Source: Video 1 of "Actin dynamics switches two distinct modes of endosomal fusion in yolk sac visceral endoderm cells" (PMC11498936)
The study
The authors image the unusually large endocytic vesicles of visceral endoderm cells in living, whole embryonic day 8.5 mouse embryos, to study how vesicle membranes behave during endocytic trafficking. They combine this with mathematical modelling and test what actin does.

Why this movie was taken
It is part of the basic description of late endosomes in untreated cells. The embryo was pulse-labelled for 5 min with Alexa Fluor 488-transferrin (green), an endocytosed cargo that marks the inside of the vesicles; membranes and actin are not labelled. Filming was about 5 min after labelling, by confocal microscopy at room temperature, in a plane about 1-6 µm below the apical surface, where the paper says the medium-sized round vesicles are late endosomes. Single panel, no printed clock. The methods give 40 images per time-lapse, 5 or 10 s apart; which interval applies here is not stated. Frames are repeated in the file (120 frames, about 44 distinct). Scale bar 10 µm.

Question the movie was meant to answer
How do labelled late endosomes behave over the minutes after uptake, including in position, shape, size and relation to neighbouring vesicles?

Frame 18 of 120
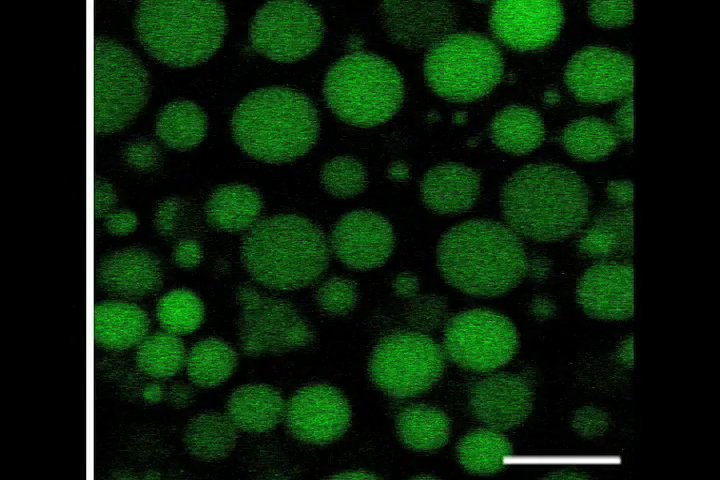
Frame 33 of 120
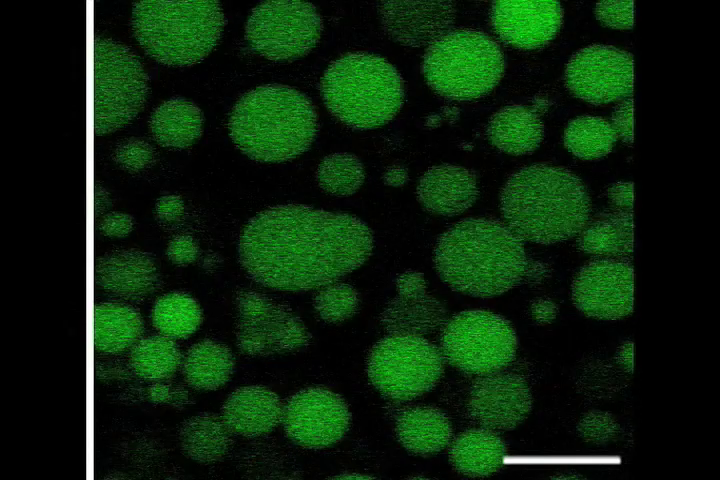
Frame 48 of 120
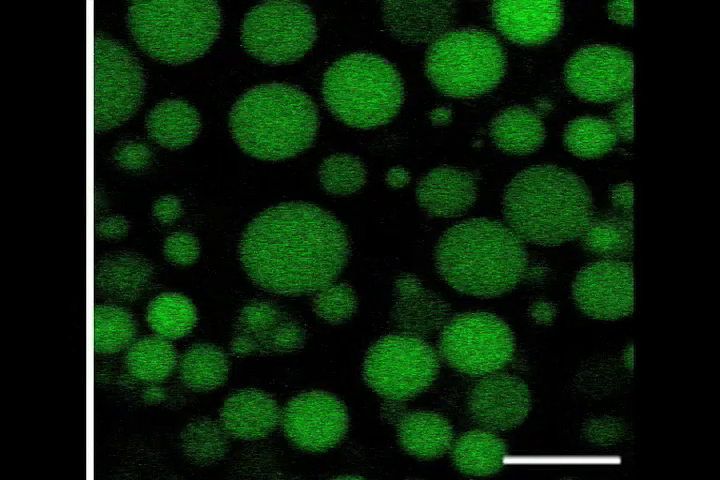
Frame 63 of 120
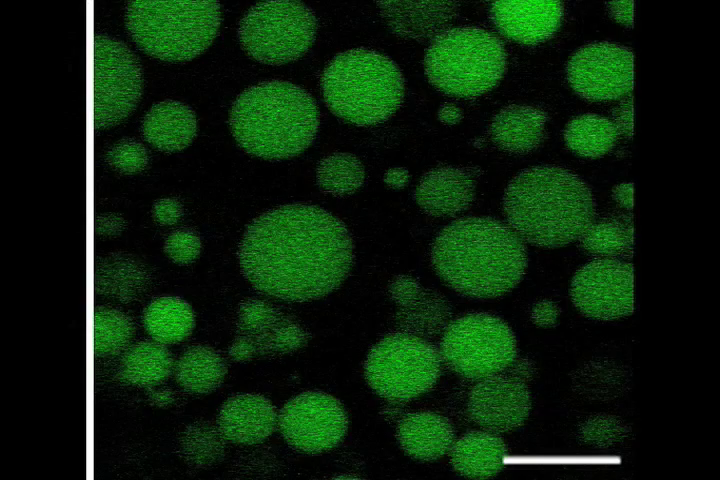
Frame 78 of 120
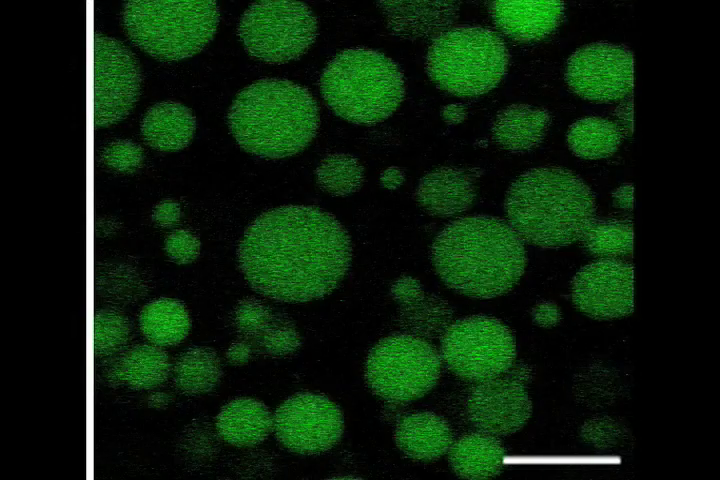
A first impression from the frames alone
Serial fusion ends in a smooth, wide body with no visible place for the surplus membrane. Seen: three neighbours join by about frame 54, and after each fusion the outline becomes smooth within a few images, with no folds, lobes or buds. The notes measured the product as about 7% wider than summed volumes predict, with a quarter to a third of the contributors' membrane left over. Established geometry: flattening a sphere enough to widen it by 7% at constant volume uses only about 1% extra area, so flattening could explain the width but not absorb the surplus. Inference: most of the membrane must be internalised, drawn into structures too thin to see, or removed. Fluid entry could also contribute to the extra width.

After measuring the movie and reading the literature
Fused endosomes show less membrane than their parts
In single-plane images, one large mouse endosome that absorbed three neighbours, and one other clearly imaged fusing pair, ended with about the summed volume but 23-29% less visible outer membrane than their parts; two other fusions were too uncertain to count, and where the membrane went cannot be seen.

Merging spheres at fixed volume always leaves membrane over. The question is whether these endosomes really have such a surplus, and whether the movie says where it goes. It cannot say where: the dye marks only the lumen, and only one plane was filmed.

The fusions are real. The central endosome joins neighbours by frames 24, 30 and 51 and becomes smooth again after each completed series. Fig. 2A prints this field over 400 s, so images are 10 s apart. The 'wide' shape is not real: every round vesicle is stretched by about 1.13 in the file, as expected for non-square video pixels. Corrected, the final product is round to 1-3%.

The extra size is small. Its radius is 4-6% above the volume-sum expectation, about 3% after allowing for the drift that made 10 of 11 untouched vesicles grow. Edge thresholds move the corrected value between about 1 and 5%.

The missing visible area survives in this target: 24-29%, against 33% for exact volume conservation; keeping all membrane would give a product 22% wider. The cleanest pair, at frame 87, lost 23-24%. That is 2 of 4 untreated groups. The other two count against a general rule: a pair with one blurred partner lost 9%, and a pair under the scale bar 12%, falling to 0% at a stricter edge threshold. In video 4, one slow bridge fusion under cytochalasin D, summed area fell to 0.78 while volume ended at 0.92, having dipped to 0.88. Video 3, also drug-treated, gave width ratios of 1.01 and 1.00 in two events, one of them clear.

Fluid entry should dilute the dye, but brightness rose in 4 of 4 groups. This is weak evidence, since apparent total signal rose beyond conservation (1.10-1.46x at half-maximum). Inference: contributors are underestimated in one plane. A 1.6-pixel error in the largest radius would cancel the two-partner excess.

Destination is untested. Dye-filled buds of about 0.3 um radius or more would probably show (synthetic test); thin tubules, empty folds and internalised membrane would not. In Fig. 2B one rim looks brighter after fusion, a lead only.

The paper reports rounding and timing; I found no area budget, and its model fixes membrane area. Membrane removal from endosomes is well known, and yeast vacuoles release boundary membrane inside. What is left is an ordinary geometric surplus, measured in a new place with limited precision.

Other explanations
1. Fluid entry widens the product: not needed, about 10-15%. It should dilute the dye, yet brightness rose in 4 of 4 groups. This is weak evidence, because apparent total signal was not conserved, so brightness is not a clean concentration meter. The frame 6 pairs (volume ratio 1.17-1.23) would fit fluid entry if taken at face value.
2. Flattening: widening by 3-7% stores only about 1% of area (geometry), so it cannot hold the surplus. May add to width; axial height untested.
3. Partners underestimated: explains the few-percent excess width. With larger partners the missing area rises towards the 33% of pure volume conservation.
4. Focus drift or real swelling: 10 of 11 untouched vesicles grew 2-6%; accounts for about a third to a half of the excess width.
5. Wide shape: pixel-aspect artefact, about 98%.
6. Membrane kept as empty folds or collapsed sheets on the surface, or as folds above or below the plane: not excluded, about 25%. In Fig. 2B (FM1-43) the rim where the smaller partner merged looks brighter at 5-20 s; 1 event, by eye, compressed figure.

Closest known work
Nearest opened besides the source: PMC7820182 (passages), review of endomembrane tension. Same: endosomes lose membrane through fine tubules while homotypic fusion adds membrane, so area and volume must be rebalanced. Differs: no before/after budget for one late-endosome fusion in the passages read, and it stresses fluid loss. Left as new: only the single-plane area budget of these fusions in visceral endoderm, 2 of 4 clear.
PMC11498936 (source, opened): same events, no budget found.
PMC6299085 (search result only): yeast intralumenal fragment pathway, a precedent for membrane going inside.
PMC9203271 (search result only): macropinosome shrinkage by ion loss.
PMC4394477 (search result only): organelle shape at constant volume and area.

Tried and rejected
Automatic event detection: first run returned nothing; the rerun listed 2 fusions in the main movie (of the 6 joinings seen), 2 in video 3 and 1 in video 5 that was not a fusion by eye. It therefore misses most events and its silence means nothing. Search for briefly elongated shapes: mostly non-fusions. Lumen brightness as a concentration meter: rejected as quantitative. First target fusion alone: not measured, because the product was still elongated when the next began. No reference-brightness or drift control was made for videos 3 and 4. Seven literature searches found no per-fusion area budget; they cannot prove absence.

